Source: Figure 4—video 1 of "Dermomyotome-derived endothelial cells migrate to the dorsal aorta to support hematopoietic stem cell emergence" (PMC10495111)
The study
The authors ask which embryonic tissues produce endothelial cells in zebrafish embryos and whether origin matters for what the cells later do. They use single-cell RNA sequencing, photoconversion, lineage tracing and live imaging.

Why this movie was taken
It is part of the basic description of early endothelial cells in the living trunk, with no knockdown or drug mentioned. A Tg(etv2.1:eGFP); Tg(phldb1:Gal4-mCherry) embryo was filmed by confocal time-lapse between the 12- and 16-somite stages. Green is etv2:eGFP, a reporter of early endothelial fate. Red is phldb1:mCherry; the somites appear red. Single panel, described as a lateral view. Printed labels: LPM, lateral plate mesoderm; S, somite; SDEC, the authors' name for certain green cells, marked by arrows. A dotted line is drawn between the LPM and S labels. Frame interval, scale and anterior-posterior orientation are not given; there is no printed clock. Some frames are repeated.

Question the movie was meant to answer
Where are etv2:eGFP-positive cells relative to the somites and lateral plate mesoderm during this period, and how, if at all, do their positions change?

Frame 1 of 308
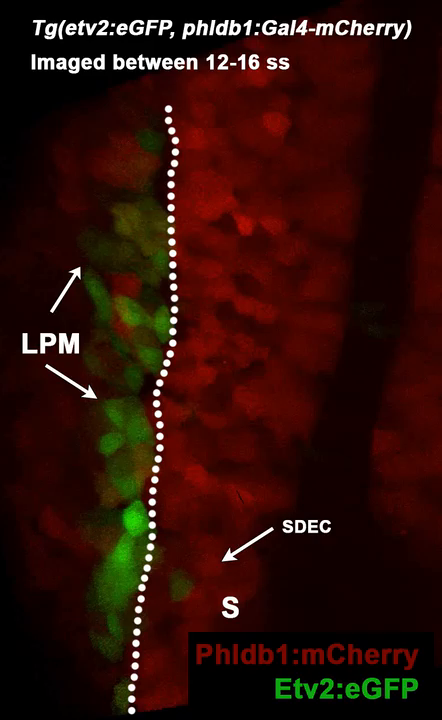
The trunk of this embryo is setting aside its first blood-vessel cells while the somites are still being added. In zebrafish, Etv2 is an ETS transcription factor that switches mesoderm toward endothelial and some blood fates; most such angioblasts are known to arise in the paired lateral plate mesoderm, then migrate to the midline beneath the somites and assemble the dorsal aorta and cardinal vein. The movie asks whether all etv2-positive cells begin in that strip, or whether some appear among the somites.

At the start, most etv2:eGFP cells lie in the lateral plate, packed in a narrow column along the somite border. Their reporter levels differ widely, from barely detectable to intense, so they have probably not switched on etv2 in synchrony. Some also carry phldb1:mCherry, which is strongest in the somites but not exclusive to them, so mCherry alone cannot prove somite origin.

One weakly eGFP-positive cell, near the SDEC arrow, already sits on the somite side, separate from the column. Its dimness would fit recent etv2 activation in place, but a single frame cannot exclude an early migrant from the lateral plate, or a cell lying above or below the somite. The unlabelled band medial to the somites is probably the axial midline, the angioblasts' usual destination.

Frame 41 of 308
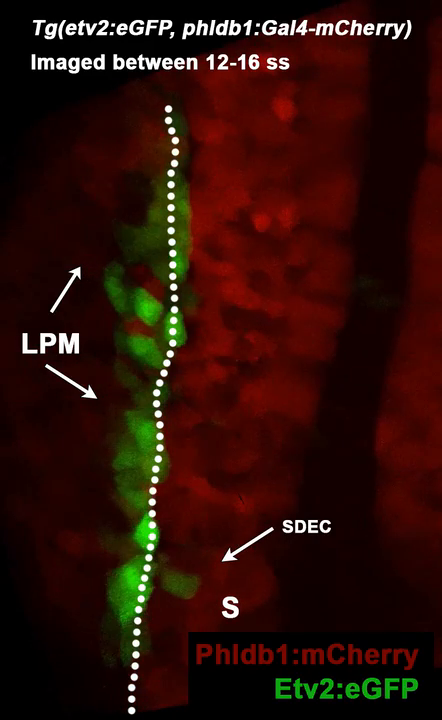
The angioblasts in the lateral plate are converging on the midline as a cohesive column, and several edge cells now lie across the dotted line, which stays in place over this interval. The lateral parts of the upper somites move medially about three-quarters as far as the column edge, while their medial parts and the axial band hardly advance. The somites are therefore probably narrowing from the lateral side and the column is following their edge, so most of this movement is whole-tissue convergence, not entry into the somite. Some active motility is likely too, since the brightest cell briefly tapers laterally, then becomes compact further medially, as a migrating cell would when it retracts its rear.

eGFP rises in many column cells, consistent with continuing etv2 activation and reporter build-up.

The SDEC stays near its original place, brightens and lengthens until its lateral end nearly reaches the column. It was not seen leaving the lateral plate, so local activation is plausible, although its earlier origin and depth remain unknown. A second, unlabelled faint eGFP spot appears just inside the mCherry-positive somite edge beside the upper column, where none was detectable at the start. It could be another somite-side cell switching on etv2, or a lateral plate cell coming into the imaged depth.

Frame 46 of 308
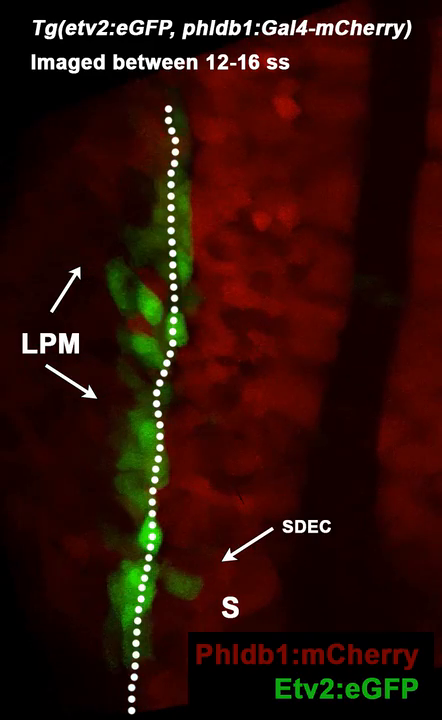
The angioblasts make only a small further advance toward the midline, and none clearly leaves the column to join the somite cells. The brightest lateral plate cell sits slightly more medial and stays compact, while the lateral margin of the upper column draws in, leaving the column a little narrower there. Lateral cells are therefore probably closing up behind those at the somite border, though a change in depth could also narrow the group.

The SDEC moves medially by about as much as its bright column neighbour, keeping its blunt medial end and faint lateral extension. Shared displacement favours tissue convergence over independent migration. The extension neither clearly touches the column nor retracts, so contact remains unproven.

Neither the SDEC nor the column brightens clearly. This is unsurprising over a short interval, because stable eGFP accumulates slowly, and it adds no new evidence about where the SDEC came from.

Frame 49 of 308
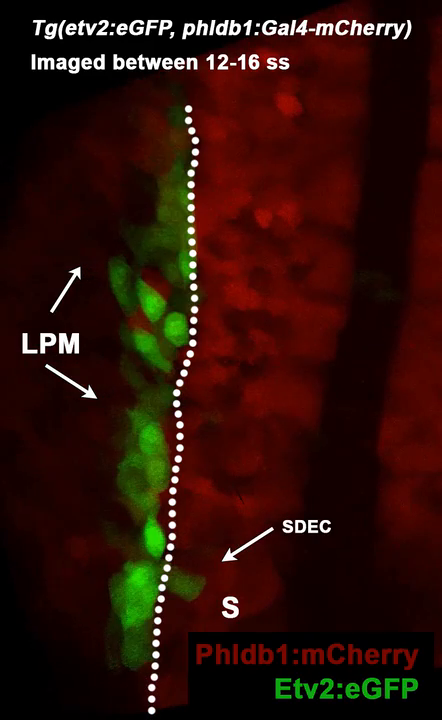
The angioblasts barely move over this interval; it is the authors' boundary that has been redrawn further medially, so crossing it cannot be used to measure migration. The lateral plate cells that seemed to have crossed now lie lateral to it, but they have not retreated. They keep their neighbours and still abut the somite, and those near the SDEC drift slightly medially, consistent with continued slow convergence of the column.

The SDEC body remains on the somite side of the new line, shifting about as little as the nearby column cells. Its lateral end now lies under the dots, so contact with the column still cannot be judged.

Among the strongly eGFP-positive cells, mCherry-positive cells with little or no eGFP keep their places. Etv2 activation is therefore probably mosaic even within the lateral plate, although overlap in depth could contribute.

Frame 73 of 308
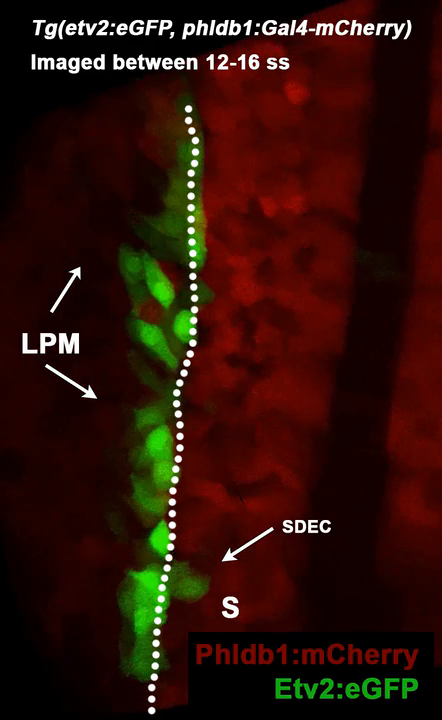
The angioblasts resume their medial advance as a cohesive group, with most of the column shifting while neighbours stay together. The dotted line holds still over this interval, and cells along the upper column now reach or cross it. Somite cells also move medially, so much of the advance is still probably carried by tissue movement. The column's lower part gains on the SDEC, whose medial end moves less, so the gap between them narrows mainly from the column side.

One strongly eGFP-positive cell draws out a thin process laterally behind its more medial body, as expected of a motile cell trailing its rear, though neighbours may also be squeezing it. Nearby, the faint unlabelled eGFP spot seen earlier at the somite edge brightens into a wedge pointing into the somite. It has lain on the somite side since it became visible, so it resembles the SDEC, but its base overlaps dim column cells and a protruding lateral plate cell remains possible.

The SDEC becomes broader and rounder and brightens by about a third, while several mid-column cells also brighten. This fits continued reporter build-up in both. Its lateral side now seems to meet the column, but overlap in depth could mimic contact.

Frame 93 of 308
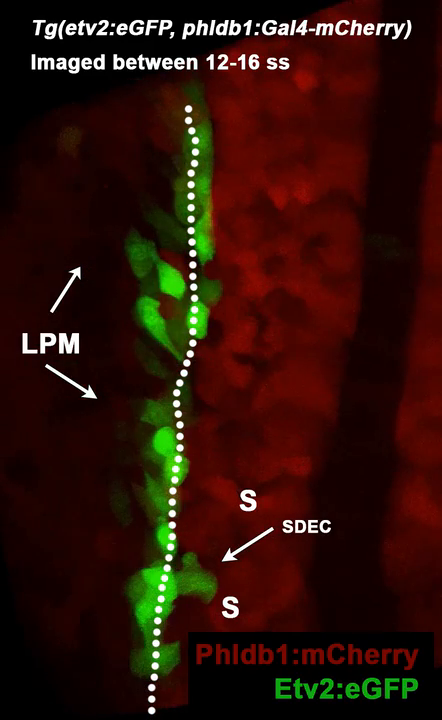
The SDEC is reshaping its medial end: the broad, rounded body now forks, with one lobe pushing along the somite and another toward the midline, as a cell testing paths between somite cells would. The forked end and thick lateral link, still touching or overlapping the column, suggest active protrusion. Its eGFP rises by about a fifth, and its medial end advances little more than the somite tissue around it. The authors now label a somite on either side, so it may lie near a somite boundary.

The column's edge cells move further onto the somite side. One bright cell stretches along the border, while the lower end pushes out a medial bulge. The faint wedge becomes a rounder lobe, now more like a cell body than a thin protrusion, but its origin remains unresolved.

The axial band and medial somite now shift the same way as the column, by roughly half its movement or more. Part of this interval's displacement is therefore whole-embryo drift or rotation, and the shape changes are the firmer evidence of motility.

Far lateral to the upper column, an isolated cell gains detectable eGFP for the first time, probably a later onset of etv2 activation, though it could also be entering the imaged depth.

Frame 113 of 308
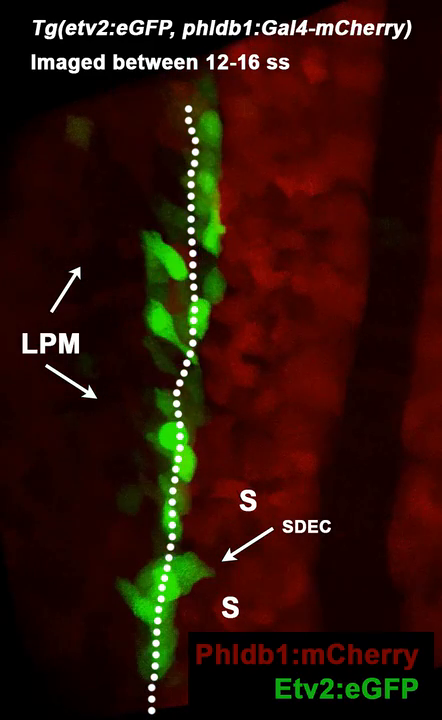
The SDEC abandons its fork and settles on a single medial point. The lobe along the somite is absorbed, the other briefly draws out into a curved, sickle-like process, and that shortens to a wedge. Its tip gains almost no ground, so these protrusions are probably exploratory rather than productive migration. Its eGFP looks somewhat stronger, but its lateral side now merges with a bright column cell, so overlap may contribute, and contact still cannot be distinguished from stacking in depth.

The column cells also remodel individually. Beside the SDEC, the bright group extends a pointed process laterally, away from the midline, which drift cannot explain. In mid-column, a bright cell rounds up its body while keeping a thin process toward the somite border, as if the body were following a leading protrusion. The upper cells brighten and become more distinct along the somite edge, consistent with continued reporter build-up.

The faint lobe brightens and now looks like a separate, angular cell on the somite side, making a mere protrusion less likely. It has been there since it first became visible, as the labelled SDEC has, but it lies beside the column, so lateral plate origin is still plausible. The isolated lateral cell brightens, and a second begins to show further along.

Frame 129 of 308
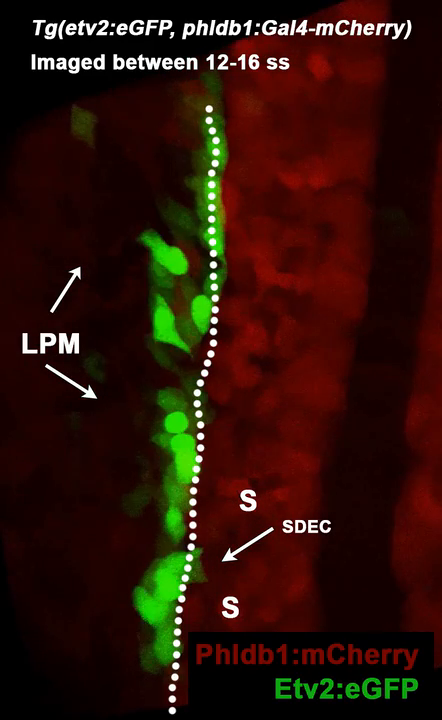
The SDEC is drawing back toward the lateral plate column. Its medial wedge shrinks to a small, faint remnant while nearby column cells stay put or edge medially, so drift cannot explain the loss. The SDEC may be joining the angioblasts, but it could also be a column cell retracting a protrusion, or one leaving the imaged depth. The adjoining bright group withdraws its lateral process and rounds into a compact cluster.

The unlabelled somite-side cell does something similar: it flattens against the upper column's edge until it forms part of a thin band along the somite. It too may be joining the angioblasts. The boundary has again been redrawn medially, so cells now lateral to it have not necessarily retreated.

Deeper in the mCherry-positive tissue beside the uppermost column, a very faint eGFP spot becomes detectable where there was none, separated from the column, as expected if a somite cell is starting to express etv2. It could also be rising into the imaged depth.

In mid-column, a strongly eGFP-positive angioblast probably divides: it rounds, then abruptly becomes two smaller bodies along the column's axis, the lower overlapping an elongated neighbour. Proliferation may therefore enlarge this population, though separation of overlapping cells is possible.

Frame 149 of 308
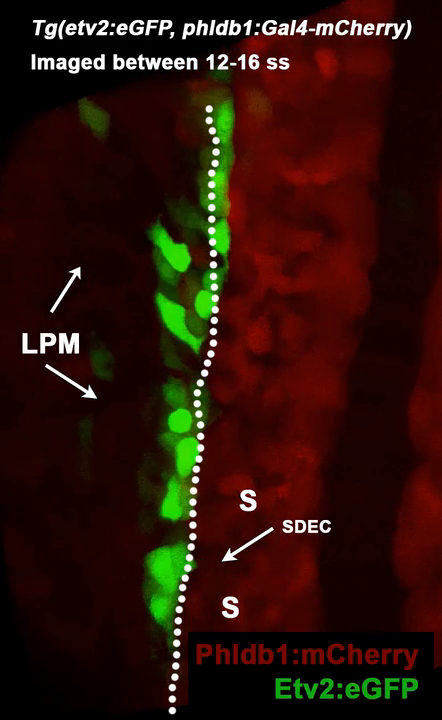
The SDEC completes its withdrawal. Its medial wedge thins to a narrow finger, briefly remains as a stub, then is almost lost into the bright column cluster while nearby somite cells barely move. That sequence looks like retraction of a protrusion or rear, so the SDEC may have joined the angioblasts. A column cell that had only probed the somite would look the same, so its origin remains open. The cluster compacts, and its lower tail largely fades or leaves the imaged depth.

The faint spot inside the somite tissue beside the uppermost column roughly doubles in eGFP while staying apart from it. Such a rise in place fits etv2 activation within the somite, though a cell moving up into the imaged depth is not excluded.

Elsewhere angioblasts polarise individually. Two bright upper cells stretch obliquely, one reaching the somite border. The band along the somite brightens and resolves into discrete cells. It moves medially by about as much as the neighbouring somite and axial tissue, so drift explains most of that advance.

The upper probable daughter stays a distinct round body, while the lower fuses in outline with its elongated neighbour. The sparse lateral cells keep gaining eGFP; in other zebrafish work the most lateral angioblasts migrate later and prefer a venous fate (PMC8863375).

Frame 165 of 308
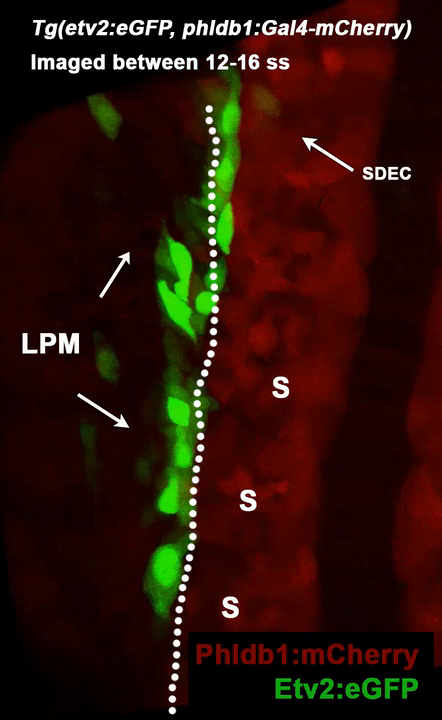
A second candidate somite-side endothelial cell is now marked by the authors: the etv2:eGFP cell that had come up from background inside mCherry-positive tissue, separated from the upper column. It is now more than half as bright again as at the previous note and has kept its distance from the column throughout. Its isolation, combined signals and gradual brightening fit local etv2 activation more clearly than the first SDEC did, but earlier migration or overlap in depth remains possible. The first SDEC does not re-emerge, and the cluster that absorbed it narrows to one main bright body as its lower part dims.

The two bright upper angioblasts reorganise actively. The upper one swings from oblique to nearly axial, keeps a thin process at its far end and extends another toward its neighbour until they appear to touch. Such contacts could help align cells into a vascular cord. Along the somite border, another cell becomes spindle-shaped, suggesting similar axial alignment.

The sparse lateral cells keep brightening, supporting later etv2 onset.

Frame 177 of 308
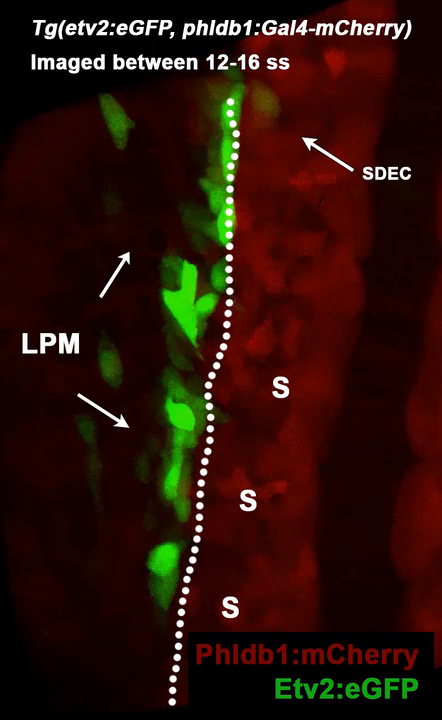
The column angioblasts are rearranging among themselves rather than advancing into the somites. The boundary has again been redrawn medially, so upper cells that now lie under or lateral to it have not retreated.

The two bright upper angioblasts close the gap between them into a compact mass. The round neighbour on their somite side elongates toward them until they appear joined. This would fit cells gathering into a cord, though overlap in depth could look the same. Below, rounded cells stretch into a narrow axial strand, which is stronger evidence of alignment along the future vessel axis.

Beside that strand, a dim process reaching the somite side withdraws, then reappears past the line. Such repeated probing suggests that not every somite-side eGFP signal is a resident cell.

The second SDEC keeps its place and compact shape apart from the column, and goes on brightening, by about a fifth. This favours a separate cell still accumulating reporter, without establishing its origin. The uppermost sparse lateral cell drifts medially and lengthens, as if beginning to migrate.

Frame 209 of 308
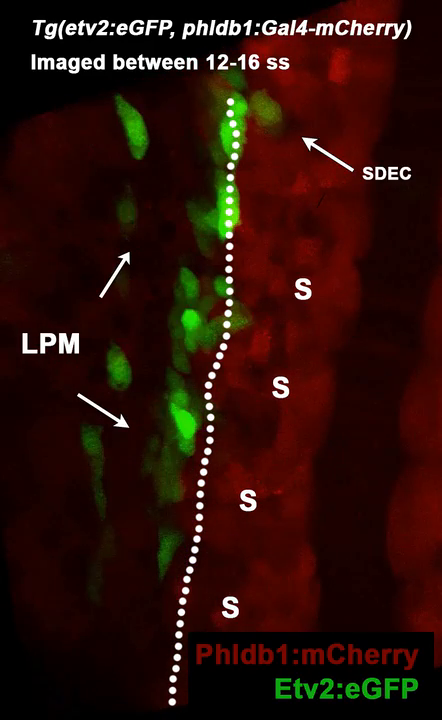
The bright upper angioblast mass loses its elongated arms and shrinks to one small, round body, leaving its dimmer neighbours distinct again. This weakens my earlier suggestion of a cord forming there. Below it, the axial strand and lowest column cell also dim, while sparse lateral cells brighten and the uppermost one lengthens. Uniform bleaching cannot explain these opposite changes. Column cells may be moving deeper on their way beneath the somites, but a shift in imaging depth is equally possible, so neither the dimming nor the brightening proves a change in etv2 activity.

Next to the shrinking mass, a faint eGFP-positive lobe emerges across the unchanged line into mCherry-positive tissue. It adjoins dim column cells, making a protruding lateral plate cell more likely than local activation, though a separate somite-side cell is possible.

The second SDEC brightens by more than half without clearly travelling. A process from the upper column arches over and appears to touch it, so the column is reaching the SDEC rather than the reverse. Against the SDEC's underside a much fainter eGFP patch becomes distinct within the somite, perhaps a second cell beginning to express etv2.

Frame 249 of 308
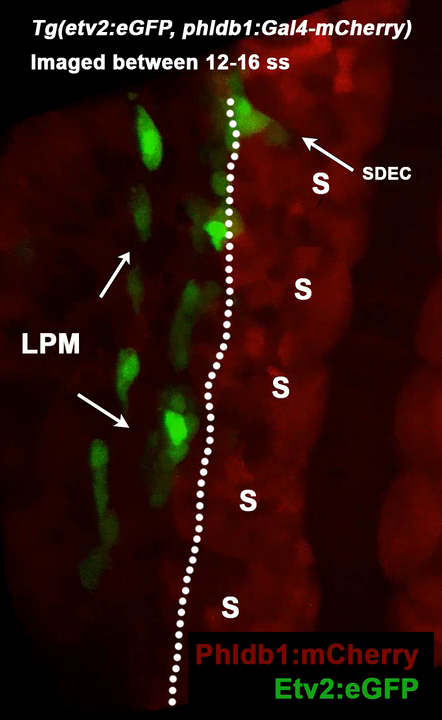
The second SDEC is now reshaping toward the column. Its rounded body lengthens, shifts laterally and merges in outline with the brightest upper column cell. Mid-level somite tissue drifts the same way but less than half as far, so drift explains only part of it, and the SDEC now seems to close the gap itself. As with the first SDEC, joining the angioblasts is plausible, though overlap in depth would look similar. The fainter patch that lay against its underside remains at its somite-facing end as a dim body with its own, much lower brightness, so it is probably a second, weaker eGFP cell rather than the SDEC's tip.

The bright strip along the border condenses into a compact body and later becomes lobed, which fits rounding or retraction rather than entry into the somite. The lower somite-side lobe persists, then fades, so it was probably transient or left the imaged depth. The lowest column cell disappears too.

The sparse lateral cells, especially the upper ones, advance medially while much of the column holds station, narrowing the gap. Their elongated shapes suggest active migration. Their eGFP mostly strengthens and another faint cell appears among them, consistent with later etv2 onset.

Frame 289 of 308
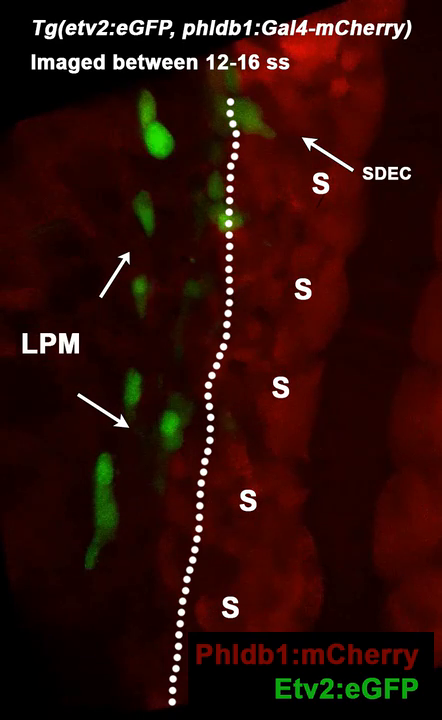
Two angioblast groups keep diverging: the inner column fades while most of the sparse lateral cells brighten and advance medially. The column's upper bright body dims first and the axial strand thins, but the lower bright cell stays strong until late, then drops quickly. eGFP is stable, so such a sudden loss points to cells leaving the imaged depth, perhaps moving beneath the somites, rather than switching off etv2.

The lateral cells shift medially although the somites and axial band drift slightly the other way, favouring active migration. The uppermost gains an elongated neighbour that grows from a small spot until the two touch, and the lowest pulls in its trailing end. Another broadens, then trails a tail that mostly disappears, consistent with changing protrusions.

The second SDEC rounds up against the column's edge. The dimmer body on its somite side almost separates, becoming a small rounded spot with a notch between them, then stretches into a rod that meets the SDEC again. This favours two adjoining cells over one cell with a process, though a narrow-necked protrusion is possible. A very faint eGFP patch across the line beside the lower cell could be a passing angioblast or a new somite-side cell.

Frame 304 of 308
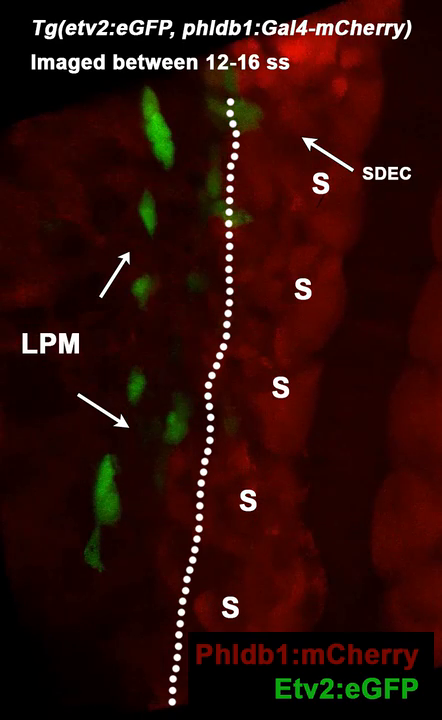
One angioblast in the lateral group now divides as the group converges. The uppermost bright cell, already rounded, abruptly becomes two round bodies along the embryo's axis, which then flatten against each other and their elongated neighbour into a tapered chain. Rounding, cleavage and re-spreading make this the movie's clearest likely division, and both presumed daughters keep strong etv2:eGFP, as expected if they inherit the stable reporter.

The other lateral cells edge slightly medially. One pulls in most of its tail. The lowest cell's tail swells into a bulb and then an angular body on a thin bridge, either a remodelling rear or a second cell separating.

The second SDEC becomes blunt and dimmer as the faint body on its somite side shortens and is lost into its outline. That companion may have joined it, withdrawn if it was a protrusion, or left the imaged depth; together they still overlap the column's edge. Below it, a dimming column cell extends a small point across the unchanged line, again showing that lateral plate cells can probe the somite. The inner column keeps fading, compatible with movement out of the imaged depth.

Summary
Etv2 steers mesoderm toward endothelial and some blood fates, and the eGFP reporter marks cells that have switched it on. Times are frame numbers, because the movie has no clock. At frame 1, most etv2:eGFP cells form an uneven column in the lateral plate, with one faint cell (SDEC) on the somite side. By frame 73 the column has brightened and shifted medially, largely alongside somites that narrow from their lateral side; from about 73 to 149 the whole tissue also drifts. One column cell probably divides by 129. The first SDEC brightens, forks at 93, shrinks by 129 and is almost lost into the column by 149. An unlabelled somite-side cell appears by about 25, brightens and flattens into the column's edge by 129. A second labelled SDEC comes up from background inside somite tissue at about 128, brightens steadily to 209, then shifts laterally and overlaps the column by 249, with a fainter probable cell beside it. Sparse lateral cells gain eGFP from about 84 onward, later advance medially, and one probably divides by 304. The inner column fades from its lowest end (129–149), then more widely after 177, probably by leaving the imaged depth.

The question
The movie answers this partly. Most eGFP-positive cells lie in the lateral plate beside the somites (frames 1–129), with two marked exceptions and at least one unmarked one on the somite side. The second SDEC's rise from background within mCherry-positive tissue (frames 120–209) is the best evidence for local etv2 activation. All three end up merging or overlapping with the column (frames 113–149 and 249–304), which would fit endothelial cells leaving somites to join lateral plate angioblasts. No mass entry of column cells into somites is seen; in a companion movie the authors describe most lateral plate cells as having ingressed beneath the somites, which fits the fading here.

Somite origin is not shown. Depth is unresolved, the first SDEC is already eGFP-positive at the start, and column cells can also probe the somites. mCherry also appears in some lateral plate cells, and the redrawn boundary cannot measure migration.

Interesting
1. A sparse lateral group becomes eGFP-positive late (from about frame 84) and moves medially as the inner column fades (177–304), against a slight opposite tissue drift. It could be a second angioblast wave, perhaps contributing to the vein; late lateral angioblasts favour venous fate in other work (PMC8863375). I am fairly sure of the advance, but not of the fate or onset. Photoconvert these cells and follow them with full-depth stacks.

2. Somite-side cells brighten in place, then merge with the column (first SDEC, frames 1–149; unlabelled cell, 25–129; second SDEC, 128–304). They may respond to guidance or contact cues. The brightening and shape changes are clear; true contact and origin are not. Use single-somite photoconversion with membrane-labelled cells in 3D, and disrupt candidate cues such as Vegf or cadherins.

3. Two eGFP-positive cells probably divide, in mid-column by 129 and laterally by 304, so proliferation may enlarge both groups during convergence. I am moderately confident, more so for the second. A nuclear histone reporter would confirm mitosis, and timed cell-cycle inhibition would test its contribution.

